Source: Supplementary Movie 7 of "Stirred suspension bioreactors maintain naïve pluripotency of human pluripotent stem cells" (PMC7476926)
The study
The authors convert human embryonic stem cells from the conventional "primed" state towards a "naïve" state with RSeT medium, grow them as floating aggregates in 100 mL stirred bioreactors, and test their growth, state and ability to differentiate.

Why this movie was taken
It belongs to the tests of differentiation in a dish. Naïve aggregates (H1 line according to the text) were collected on day 4 of bioreactor culture, plated on Matrigel whole or as single cells, grown to 80–90% confluence and put through a published cardiomyocyte (heart muscle cell) protocol. The text also mentions a lactate-based selection and analysis at day 20; whether this movie was taken before or after selection, and on which day, is not stated. Single transmitted-light view of living cells, apparently phase contrast; no fluorescent marker is described, so colours do not report a molecule. 50 frames; frame interval, playback speed and scale are not given.

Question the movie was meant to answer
How do the cells in this culture behave over time, and does any behaviour differ between parts of the field?

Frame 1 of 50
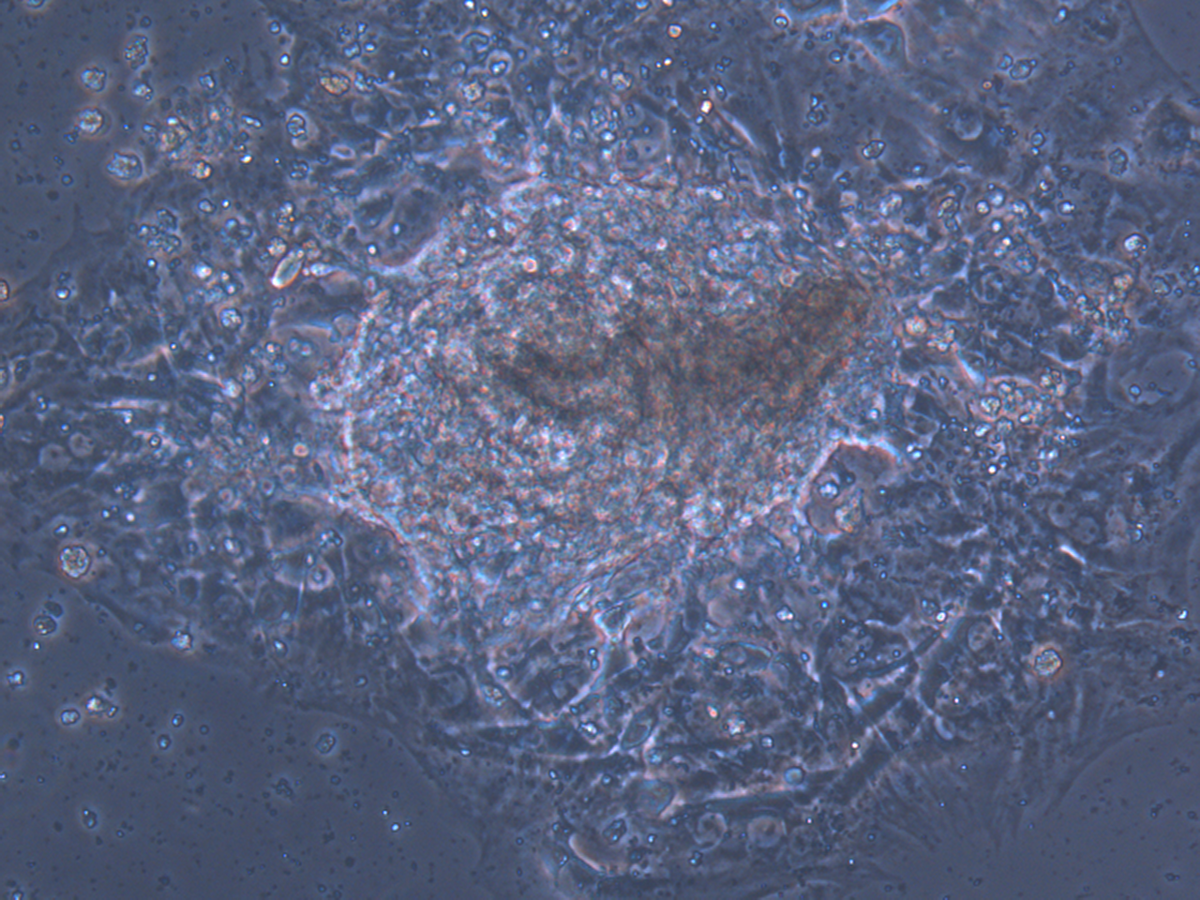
The culture is a patch of differentiating human pluripotent stem cell progeny in which a compact, multilayered mound has formed within a thinner sheet of spread cells. Light is lost most in the mound's core, where cells are probably stacked deepest, and individual cells cannot be resolved there. Around it, flat and elongated cells anchor to the Matrigel, and at the lower margin they end in broad, streaked lamellae facing bare substrate. Many rounded, refractile cells and fragments lie on and around the sheet; they are probably dying or detached cells, common in cardiac protocols and expected after lactate selection, though this frame cannot show which stage this is.

If the mound contains cardiomyocytes, known physiology predicts spontaneous beating: immature stem-cell-derived cardiomyocytes depolarise on their own, calcium entry triggers further release from internal stores, and calcium binding to troponin lets myosin pull on actin. Gap junctions spread the excitation, so coupled cells shorten together, while non-muscle neighbours would move only if tugged. The movie therefore tests function: does tissue shorten and relax repeatedly, and where?

At this moment the patch is attached and cohesive, with a sharply bounded mound edge that suggests tight cell–cell adhesion, possibly under tension. One still frame reveals neither contraction nor cell identity.

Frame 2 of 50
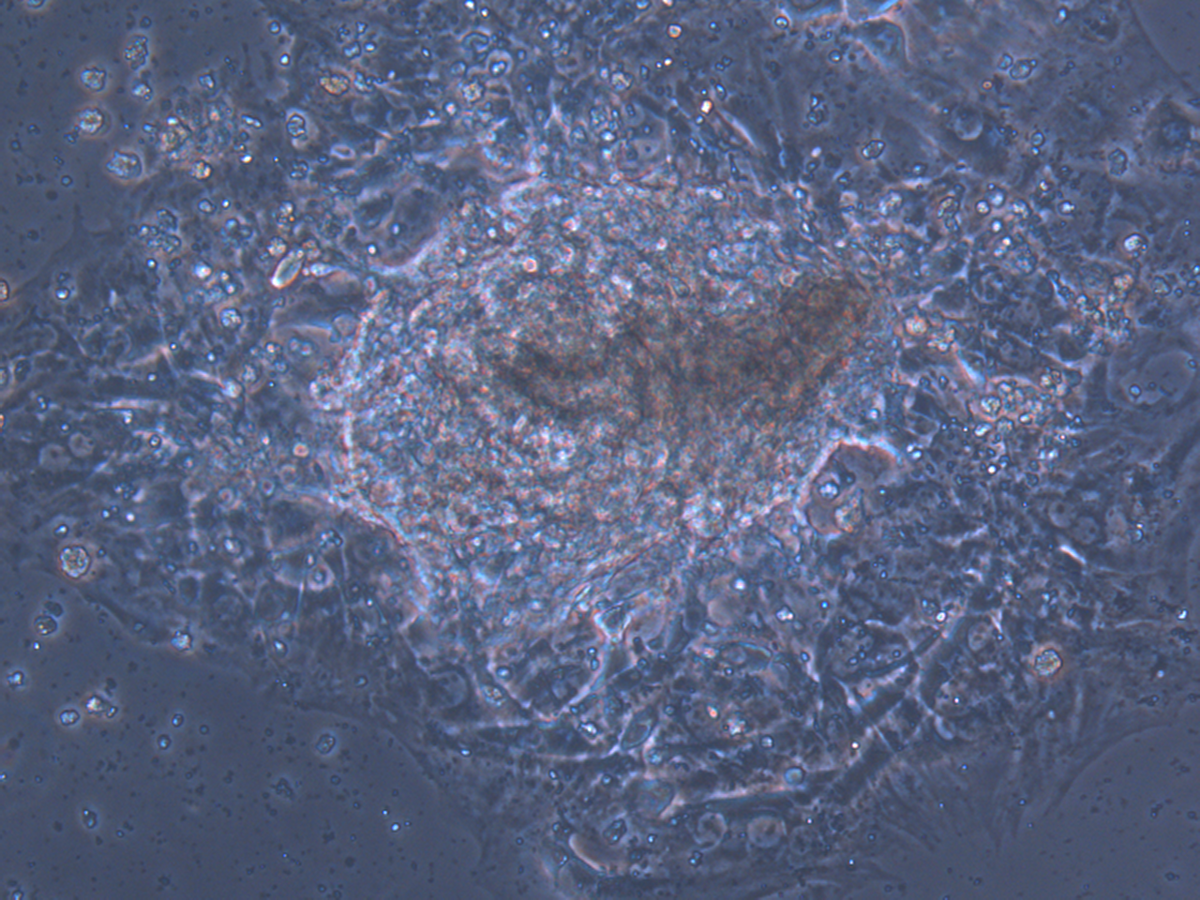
The patch is mechanically quiet over this step. The mound's boundary, the spread cells attached along it and the elongated refractile cell just outside it all keep their positions and shapes, with no inward pull or recoil that would mark a contraction. The slight differences are no larger than frame-to-frame flicker, and loosely attached round cells show no clear shift either.

If the mound does contain cardiomyocytes, this stillness would fit the resting interval between beats, when cytosolic calcium is low, troponin–tropomyosin blocks most myosin binding and pacemaker currents slowly bring the membrane back towards threshold. It fits equally well with non-contractile tissue. With the frame interval unknown, two similar frames could also have caught the tissue at the same point of its cycle. The pair therefore gives a useful baseline for judging later displacement, but does not yet show whether any part of this culture beats.

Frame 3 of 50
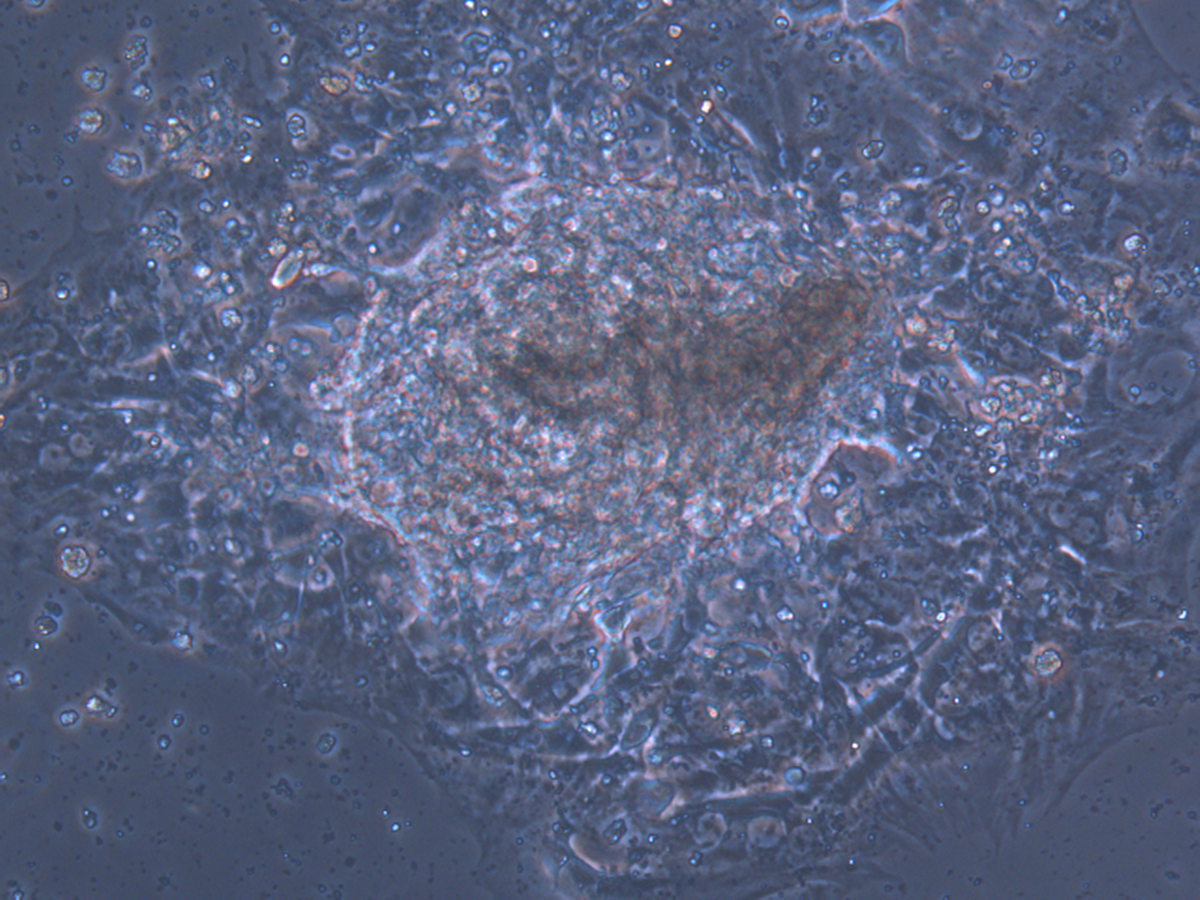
The beating machinery, if present, stays mechanically quiet for a second step. The mound's edge, the spread cells anchored beside it and the refractile elongated cell just outside keep their spacing and shape, and the dense core shows no shortening or recoil.

The mound's edge and its attached neighbours hold still together, so this interval shows neither active shortening nor passive tugging of the surrounding sheet. Whatever resting tension the mound carries is probably balanced by its adhesions to neighbouring cells and to the Matrigel. One slow exception is a rounded, granular clump at the mound's far flank, which has crept away from the mound by about 0.3% of the mound's width since the first frame, while cells around it stay put. It could be a loosely held cell drifting, or one being drawn along by a retracting or crawling neighbour.

Three similar frames make a pause between beats, or tissue that does not beat, equally acceptable readings. With the frame interval unknown, the length of this quiet period cannot be turned into a beat rate.

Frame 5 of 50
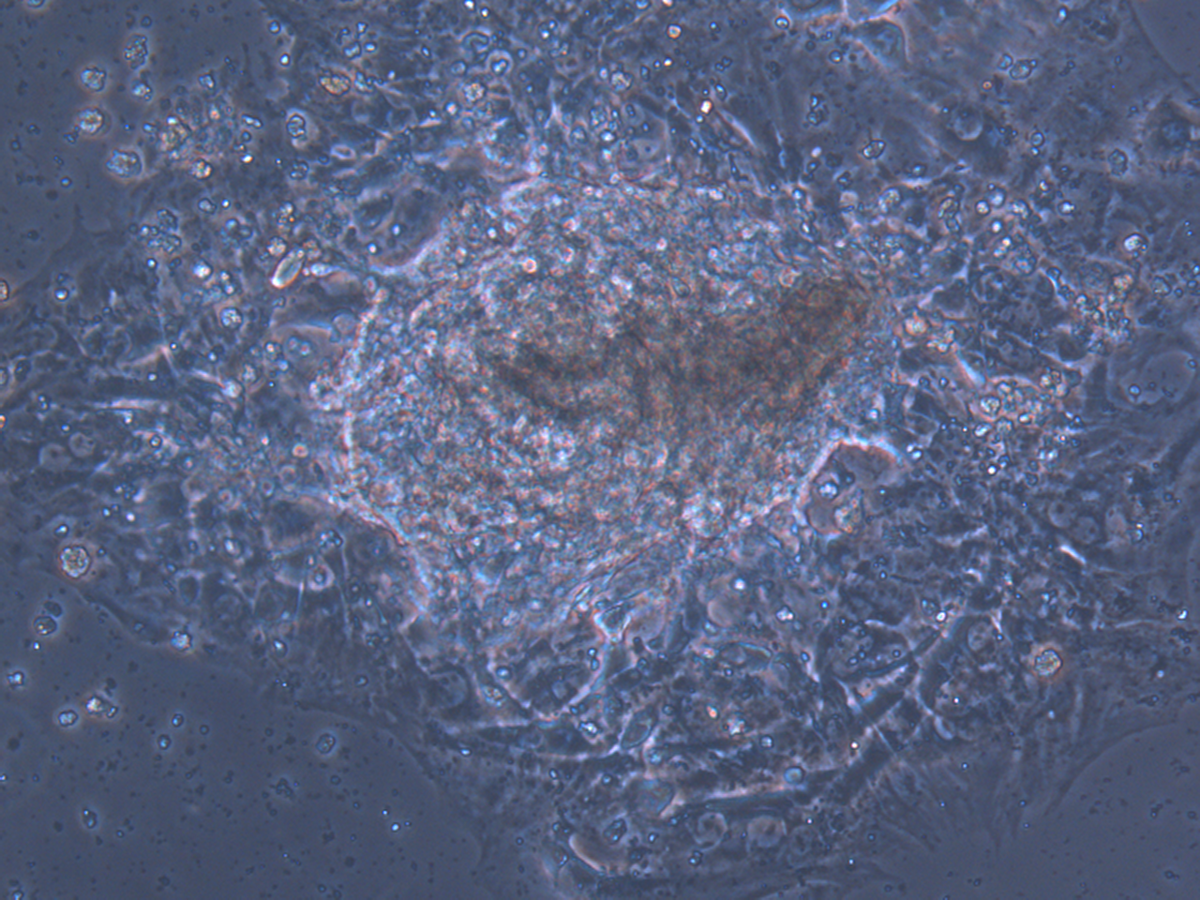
The mound makes a brief twitch and is almost relaxed again by the current frame, the first sign of beating tissue here. Midway through the interval, its packed interior shifts and deforms: the dense core looks darker, with a sharper lower border, and the flank beside a small bright-edged pocket is drawn in by about 2% of the mound's width. The pull reaches well beyond the mound. The rim, the refractile elongated cell and much of the spread sheet move inward by up to about 1% of that width, while the bare-substrate margin and the debris on it stay put, which argues against stage movement or a whole-field focus change.

This fits a synchronous contraction: a calcium rise probably drove cross-bridge cycling across coupled cardiomyocytes, and calcium reuptake plus elastic recoil restored the shape. Thickening as the tissue shortens could explain the darker core. The sheet's movement towards the mound could be passive tugging through cell–cell adhesions, though some sheet cells may also shorten themselves. The relative speeds of shortening and recovery are unresolved.

The earlier stillness now looks more like rest between beats than non-contractile tissue, but one twitch does not establish rhythm or cell identity.

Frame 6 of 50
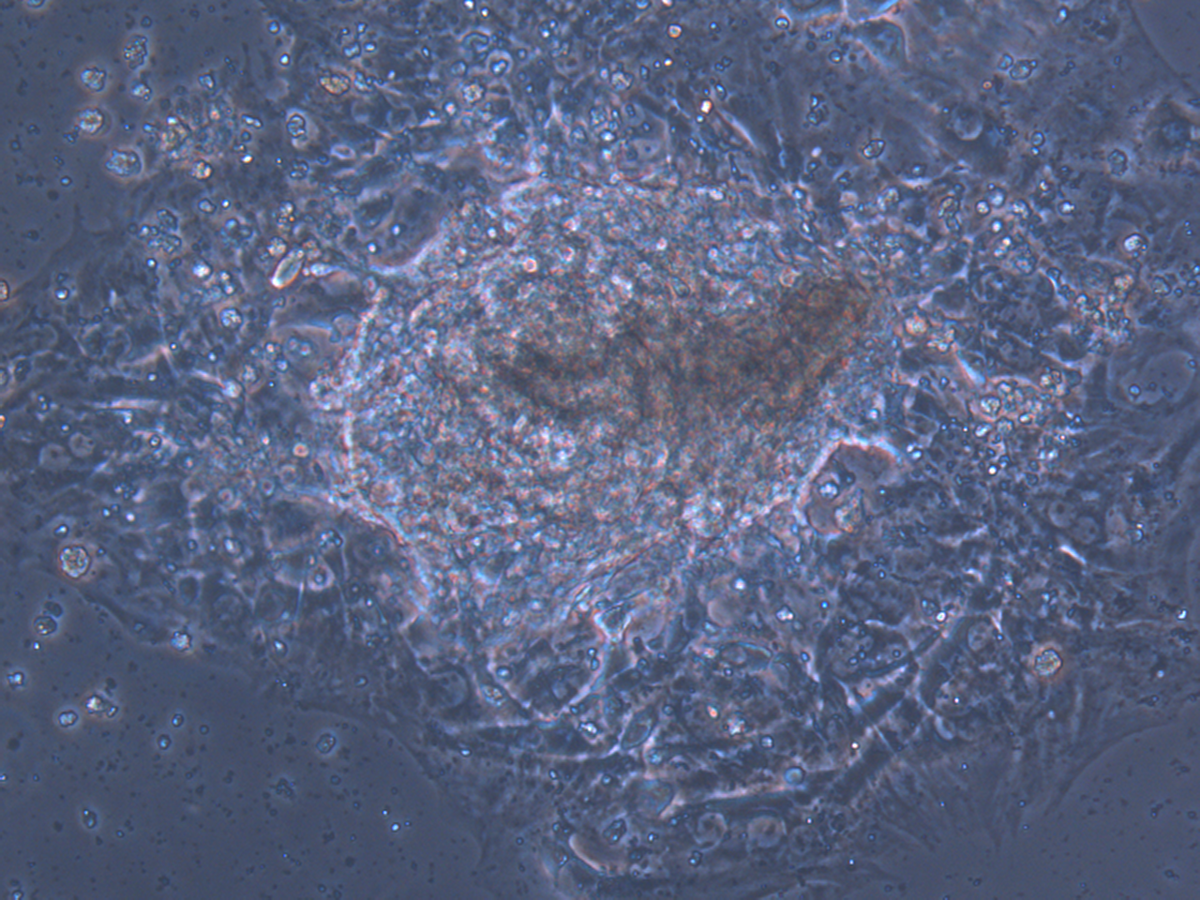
The mound is at rest and the sheet around it completes its recoil. The mound's boundary, the packed cells inside it and the dense core hold essentially the arrangement they had one frame earlier, with no second twitch. In part of the spread sheet between the mound and the streaked lamellae, cells that were still displaced towards the mound in the previous frame now slip back to their resting places. The sheet therefore finishes relaxing after the mound, as expected if viscoelastic, adherent cells give the pull back slowly; later activity in those cells cannot be excluded.

If the twitch was a cardiomyocyte beat, the tissue is now probably in its diastolic interval: calcium has been pumped back into internal stores or out of the cell, cross-bridges are mostly detached, and pacemaker currents may be building towards the next threshold. None of this can be seen directly here. The recovered resting shape also suggests that the deformation was elastic, leaving the mound's attachments intact. Whether the twitch repeats remains open.

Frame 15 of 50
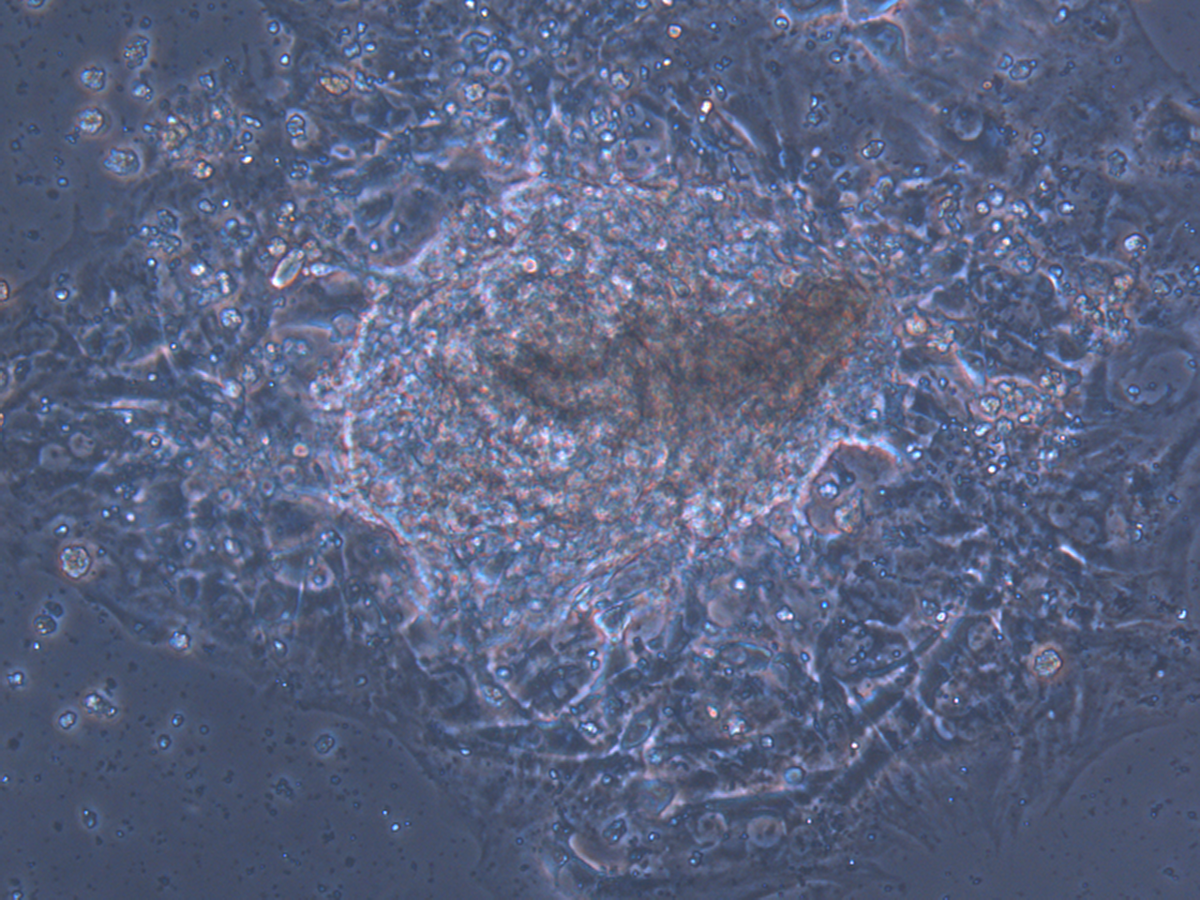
The mound beats twice in this interval, at frames 9 and 14, and relaxes fully after each, so the earlier contraction was not a one-off. Each time the packed interior shifts and blurs for one frame, the dense core's lower border sharpens, and the rim, the refractile elongated cell and much of the spread sheet are drawn inward before returning. The pull is largest within the mound and its flank and vanishes at the bare margin.

Three beats spaced five frames apart suggest a regular pacemaker: spontaneous action potentials probably spread through coupled cardiomyocytes, each releasing calcium that is then cleared before the next beat. The beats per minute remain unknown, and so does molecular identity.

The mound's resting shape matches that before the beats, so its adhesions withstand repeated loading. Beside one flank, however, the rounded clump keeps moving away from the mound, by now about 3% of the mound's width from its starting place, and a thin cell margin next to it is swept the same way, opening a clearer patch. The movement continues through rest frames without a step at each beat, which fits slow retraction, crawling or drift better than a jerk from single contractions.

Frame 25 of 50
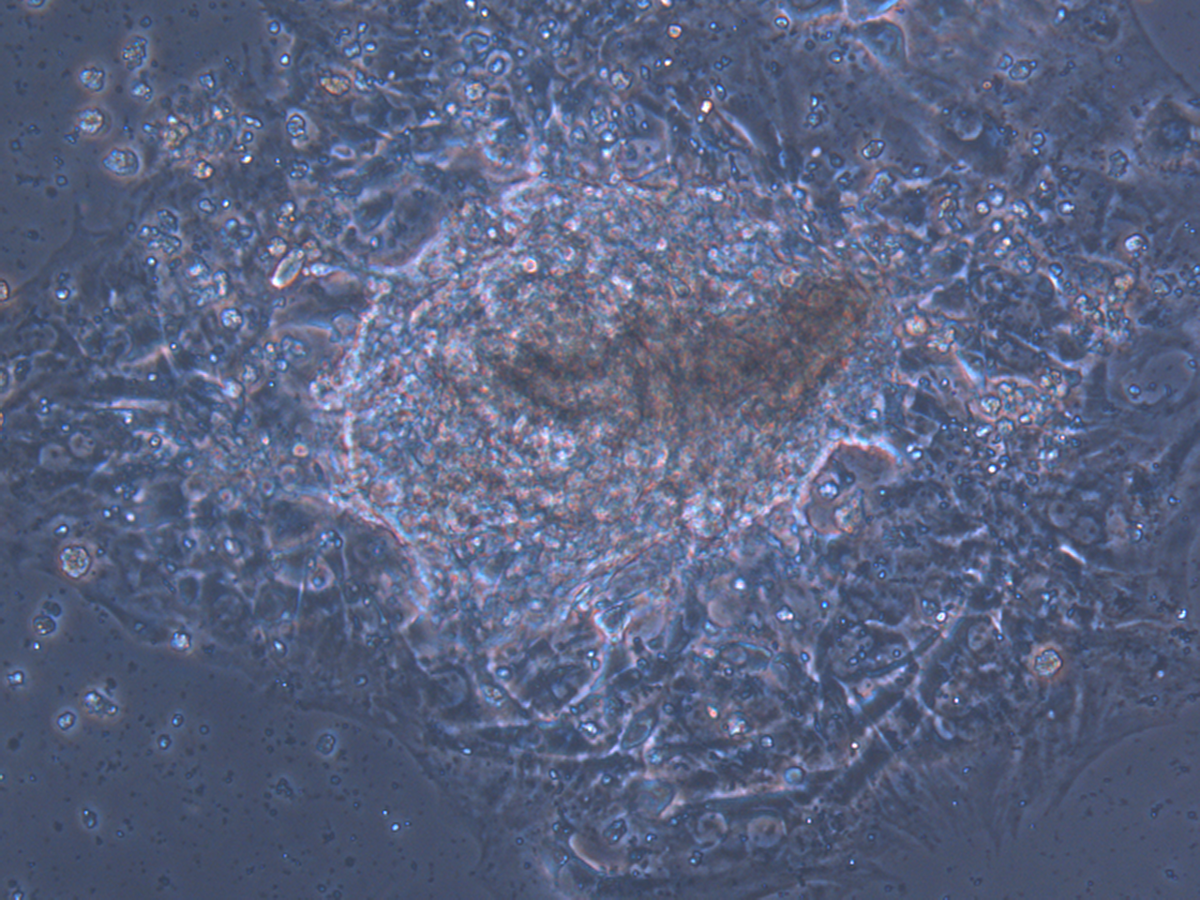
The mound keeps beating without changing its resting state: it contracts at frames 19 and 24, each time after four frames close to rest, and is almost fully relaxed again in the frame that follows. As before, the packed interior shifts and loses focus, the dense core's lower border sharpens, and the rim, the elongated refractile cell and the attached sheet are drawn towards the mound and released.

Five beats at five-frame spacing now support a rhythmic pacemaker over random twitching, although the spacing cannot be converted into a rate and faster beats could fall between frames. Probably, spontaneous depolarisation triggers each beat and gap junctions recruit the interior within one frame; a single beat sampled this coarsely does not reveal where excitation starts.

The mound returns to the same shape, so repeated loading causes no visible compaction or detachment of it. The clump beside the flank still creeps outward, but several times more slowly than in the previous interval, as a relaxing or partly re-anchored structure might. The surrounding spread cells move only in step with the mound, with no rhythm of their own.

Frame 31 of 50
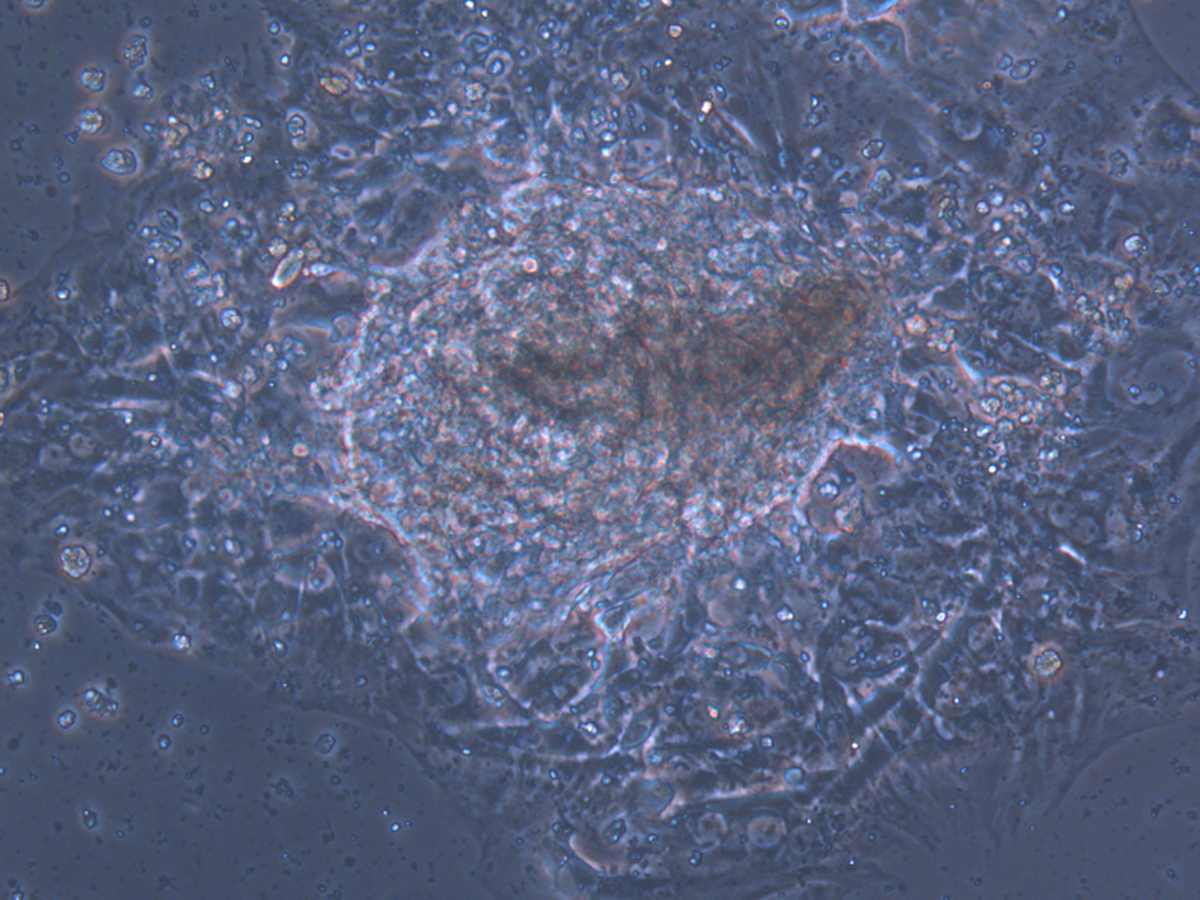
The mound goes through another brief contraction and is relaxed again by the current frame. After about three quiet frames, the packed cells along its flank and around the dense core begin to shift late in frame 28 and are already recovering in frame 29. That recovering frame shows the order of relaxation: the rim nearest the elongated refractile cell is almost back in place, and the mound interior about half way, while the sheet beyond the mound is still mostly displaced inward. Debris on the bare margin stays put, so this is not a whole-field focus change.

Relaxation that begins in the mound and reaches the sheet later fits a contractile centre pulling on viscoelastic, adherent neighbours. In cultured human cardiomyocyte sheets, too, relaxation spreads from the centre outward, and the order of mechanical motion need not follow the order of electrical excitation (PMC7511828), so this sequence does not map the pacemaker.

The twitch again follows the last by about five frames. Such regularity fits spontaneous pacemaking, probably driven by membrane currents and calcium cycling, with each beat restarting once excitability recovers. Beats missed between frames could still hide a faster rate. The mound's resting shape and attachments are unchanged.

